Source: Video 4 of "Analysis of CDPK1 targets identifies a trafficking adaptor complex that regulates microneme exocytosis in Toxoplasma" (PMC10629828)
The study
The authors look for proteins phosphorylated through CDPK1, a calcium-dependent kinase of the parasite, and test what CDPK1 and one target, HOOK, do for micronemes, the secretory organelles used in motility and invasion. Proteins are depleted with an auxin-inducible degron.

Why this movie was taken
It is one of a set of live recordings of the TIR1 control line, which carries the degron machinery but has untagged, normal HOOK. The parasites are intracellular, inside a vacuole in human foreskin fibroblasts. The microneme membrane protein CLAMP is fused to mNeonGreen at its own locus. Here they were pre-treated with vehicle (no auxin) and given DMSO, the solvent control for zaprinast, a drug that raises parasite calcium. In this set of experiments the addition was made at 30 s or 1 min; which applies here is not stated. Single panel; colours appear to show one channel's intensity, dark purple low, yellow-white high. The printed clock runs from 0 to 132 s. Scale bar 5 µm.

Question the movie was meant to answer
How does the CLAMP-mNeonGreen signal, its distribution and brightness in each parasite, behave over time when only solvent is added?

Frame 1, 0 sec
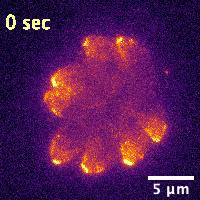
The parasites sit in a resting rosette inside their vacuole, with their micronemes held mostly in the front halves of the cells and not being visibly mobilised. About eight *Toxoplasma* are in this plane, and the CLAMP-mNeonGreen signal lies toward the vacuole's periphery, as expected when apical ends point outward and posterior ends meet near a central residual body. That centre is dim, so little CLAMP is stored there.

Micronemes are small secretory organelles beneath the apical surface that carry the adhesins and invasion proteins needed for gliding and host-cell entry. From other work, rising calcium activates CDPK1, which promotes their movement to the apical tip and exocytosis there; HOOK, a motor adaptor, probably helps carry them along microtubules. Here HOOK is normal, but the addition will be solvent only, testing whether CLAMP stays put without a calcium-raising drug.

Most parasites already have a small, intense CLAMP accumulation at the outer end, with a grainier, weaker signal spreading back through the apical region. A pool near the tip therefore exists before any stimulus, probably docked or closely packed micronemes, so tip brightness alone cannot be read as a response. Differences between parasites probably partly reflect how each is tilted through the focal plane.

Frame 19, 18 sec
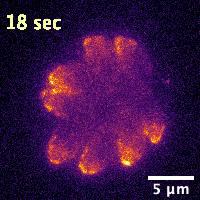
The parasites remain at rest, with their micronemes still apical. The CLAMP signal loses brightness in steps over these 18 s, but it does so in the tip pools, the grainy apical regions and the diffuse haze of the vacuole together. Loss from all these places at once probably reflects mostly photobleaching. Even the earliest addition time, 30 s, has not arrived, so solvent cannot be the cause.

Secretion would fit less well: CLAMP is a membrane protein, so fusing micronemes might be expected to pass it to the parasite surface, and no surface outline appears.

The fading is uneven. One parasite keeps an intense tip while neighbours' tips weaken, and in the adjoining pair the compact tip pool breaks into grains by 18 s as the pair shifts slightly outward. These parasites have probably tilted or moved through the focal plane, although local microneme rearrangement cannot be excluded. This baseline decline must be allowed for when judging later dimming.

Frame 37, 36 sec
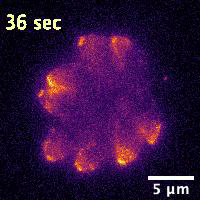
The parasites still hold their micronemes apically, and nothing in this interval looks like a coordinated response. Each keeps its CLAMP signal at the outward-facing end, with no shared movement into the tips and no abrupt loss from them. At 30 s the decline briefly reverses: the apical regions of all eight parasites, the haze and even the field outside the vacuole brighten together by a few percent, then fall back by 36 s. CLAMP cannot rise outside the parasites, so this is probably stray light or a focus disturbance. The study's zaprinast recordings of the same line show the same step at 30 s, so it probably marks the addition. If so, DMSO has not triggered mobilisation so far, though 6 s is a short test.

Other changes differ from cell to cell. The brightest tip softens, one of the adjoining pair gains a compact streak while its partner fades, and one far parasite's signal narrows to a small apical spot. The rosette also shifts by roughly 0.3–0.5 µm, mostly between 24 and 36 s, without parasites separating, so this is probably sample drift with slight tilting rather than motility.

At 30 s one parasite shows a faint tapering flank reaching toward the centre, weaker by 36 s. The plane probably caught more of its length, although some lateral micronemes or surface CLAMP are possible.

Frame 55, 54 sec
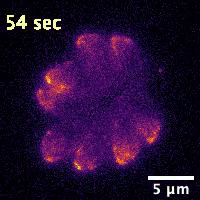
The parasites stay quiescent, keeping most of their micronemes in the apical half and holding the rosette together. CLAMP stays concentrated at the outward ends while tips, apical regions and the vacuole's haze keep fading together, which still fits mostly bleaching. If DMSO went in at 30 s, 24 s have passed without a shared apical build-up or sudden tip loss; if it comes at 1 min, this is still baseline. In the study's zaprinast recording of the same line and vehicle pre-treatment, several tips had become brighter and more compact by 48 s, so a response of that kind would be visible.

In the adjoining pair, the streak gradually resolves into a compact tip spot and a separate, deeper patch, and between 48 and 54 s the neighbour's small spot gives way to a dimmer, rounded apical arc. Such arcs probably show micronemes lying under the apical cortex as the cells tilt, although local microneme movement or some CLAMP at the surface is possible. Elsewhere one tip sharpens while its neighbour's spreads into grains, so no common signal seems to be acting.

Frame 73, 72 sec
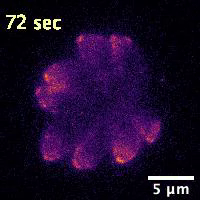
The parasites remain quiescent, with micronemes kept in their apical halves, and both possible addition times have now passed, by 42 s or 12 s. No shared tip build-up, surface outline or parasite movement appears, so solvent has not visibly mobilised micronemes, although 12 s would still be a short test.

CLAMP keeps dimming steadily in the deeper regions and haze, which probably reflects continued bleaching. Between 66 and 72 s most tip spots lose a little more, about 10–17%, and look softer, while the apical regions behind most of them fall by less than 10%. Slight defocus would blur compact spots more than broad regions and so fits this, although weak release from the tips cannot be excluded.

In the adjoining pair, one parasite retains its tip spot while its deeper patch becomes diffuse, and by 60 s the other's arc resolves into two patches. The lower parasite whose compact spot stood out at 54 s loses about a third of its tip signal by 72 s, with no real recovery, and the spot broadens into a band along its outer edge. Tilt could do this, as could a small local rearrangement. One parasite's CLAMP forms a V around a dimmer core, probably micronemes along both sides of the apical cortex.

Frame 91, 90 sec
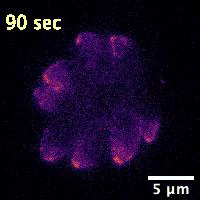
The parasites stay quiescent 30 or 60 s after solvent, depending on when it went in, with their micronemes still apical and the rosette intact. CLAMP keeps dimming, and the haze and deeper apical regions now fade more obviously than several tips. Those tips therefore stand out more, but without a shared rise in their own signal this is not evidence of microneme delivery. Bleaching plus a slight focus change remains the likeliest cause.

Only one lower parasite gains a brighter, compact tip, as its curved band at 78 s condenses by 84–90 s. Local microneme movement is possible, but tilt could do the same. In the adjoining pair, the deeper patch that had looked diffuse is compact again at 90 s, so that pool had not dispersed. Its partner's two patches blur by 78 s, and a small tip spot returns only briefly at 84 s. The V-shaped distribution loses its inner arm by 84 s, as expected if one side of the apical cortex left the focal plane.

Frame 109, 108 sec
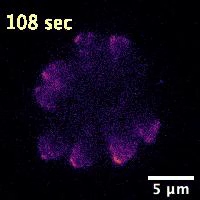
The parasites remain quiescent 48 or 78 s after solvent, depending on when it went in, with their micronemes still apical and the rosette intact. CLAMP keeps dimming overall in tips, apical regions and haze, and no surface outline or parasite movement appears. This still fits bleaching plus slight focus change better than secretion, although weak, unsynchronised release could go unnoticed as the signal nears background.

The changes remain individual, and some reverse. In the adjoining pair, the deeper patch spreads from 96 s and is diffuse by 108 s while that parasite's tip spot weakens but persists. Its partner's tip spot becomes more distinct at 96–102 s because it fades less than its surroundings, not because its own signal rises, and it dims by 108 s; this is not evidence of delivery to the tip. The V-shaped distribution regains a faint inner arm by 102 s, supporting the view that those micronemes had left the focal plane rather than been lost. One lower parasite keeps the brightest tip throughout, so at least that apical pool remains in place.

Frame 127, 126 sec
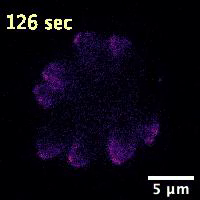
The parasites remain quiescent 66 or 96 s after solvent, depending on when it went in, keeping their remaining CLAMP signal apical and the rosette intact. Dimming continues in the apical regions and haze, as expected from bleaching, with no shared tip build-up or parasite movement.

The lower parasite that had kept the brightest tip loses that distinction stepwise between 114 and 126 s, and its tip fades more than the region behind it. Tilt or focus change probably adds to bleaching, but a small local release cannot be excluded. On the opposite side of the rosette, the upper parasite nearest the adjoining pair has a tip that blurs at 114 s and is more compact at 120 s without becoming brighter, which favours focal shifts there.

By 126 s, the lower member of the adjoining pair shows patchy CLAMP around a dim core, and another parasite a curved band. These probably are oblique sections through micronemes beneath the apical cortex; surface CLAMP is less likely without a continuous outline. The V-shaped distribution again narrows to its outer arm.

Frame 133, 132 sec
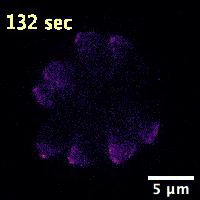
The parasites end the recording still quiescent, 72 or 102 s after solvent, with their detectable CLAMP apical and the rosette intact. Haze and most apical regions fade a little further without a shared tip build-up, surface outline or parasite movement, so bleaching still explains the overall loss best.

The remaining changes are individual. In the adjoining pair, the lower parasite's patches around a dim core become a streak along its outer edge, while its partner's tip spot and deeper patch both soften. One lower parasite now shows a compact tip spot, and its neighbour's curved band fills into a wedge. Because tips sharpen as well as fade, tilt or focus change remains likelier than discharge, though small local microneme movements cannot be excluded.

Over the whole movie, then, CLAMP dims but keeps its apical distribution. Solvent alone causes no visible coordinated mobilisation; in the matching zaprinast recording, tips had condensed by 48 s and parasites were leaving by 96 s. The decline is a baseline only for recordings bleached at a similar rate, because solvent recordings of the study's other lines fade less over the same time.

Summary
*Toxoplasma* stores adhesins and invasion proteins in micronemes near its apical end. From other work, a calcium rise activates CDPK1, which promotes microneme movement to the tip and exocytosis. Here about eight intracellular parasites, with normal HOOK, receive only solvent.

At 0 s they form a rosette with CLAMP toward their outward-facing apical ends. Most already have a dense tip pool and a grainier signal behind it, while the centre is dim. CLAMP dims by 18 s, before either possible addition time. At 30 s all parasites, the haze and the field outside the vacuole brighten slightly together, then fall back by 36 s; this is probably a disturbance from the addition rather than a CLAMP response. By 72 s both possible times have passed, and dimming continues in tips, deeper regions and haze through 132 s. This is probably mostly photobleaching, with focus changes adding unevenness.

Individual tips and patches sharpen, spread or fade, without a shared sequence. One lower parasite has the brightest tip from about 78 to 114 s, then loses that distinction by 126 s. No surface outline, egress or separation appears, and the remaining CLAMP is still apical at 132 s.

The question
With solvent alone, CLAMP-mNeonGreen loses much of its brightness in every parasite, the tips ending at about a fifth to a quarter of their starting displayed level, but it stays apical, with no coordinated movement into the tips or sudden release. The movie answers this clearly for overall distribution and only partly for brightness. Frames at 0, 36, 72, 108 and 132 s show the retained apical pattern, and 0–18 s shows that dimming began before solvent. In the study's zaprinast recording of the same line, tips condensed by 48 s and parasites were leaving by 96 s, so such a response would have been visible here.

Bleaching cannot be formally separated from loss of focus or weak secretion in one plane. Solvent recordings of the study's other lines fade less, so this decline is not a general baseline. The addition time is unstated; the field-wide step at 30 s, shared with the zaprinast recordings of this line, makes 30 s likely, giving about 102 s of exposure (72 s if it was 1 min). Small redistributions late on could be lost in the dim signal.

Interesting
1. A dense tip pool exists in most parasites at 0 s. It could be docked micronemes ready for early release, or simply tight packing in a narrowing cell. I am confident of the pool, but not of docking. Electron tomography, or super-resolution imaging with an apical-tip marker, would test this.

2. CLAMP sometimes forms a V or a one-sided band around a dim core (one parasite, on and off from 60 to 132 s). In other work micronemes appear to be stored along the subpellicular microtubules near the apical polar ring [PMC10294612], so they may line the apical cortex here, with one side leaving focus. I am moderately sure; true asymmetry or surface CLAMP remains possible. Fast volumetric imaging with tubulin and surface markers would distinguish these.

3. Between 0 and 132 s the parasites shift by about 0.7–1.6 µm, most of the lower ones moving further than the upper ones, as if the rosette also turns by a few degrees. A large share of this comes between 24 and 36 s, around the likely addition. The parasites may be held together by the vacuole and residual body while host-cell motion, liquid addition or stage drift moves them. I am fairly sure of the shift and turning and less sure of the cause. Host-cell and vacuole markers, with fixed reference beads, would separate these.

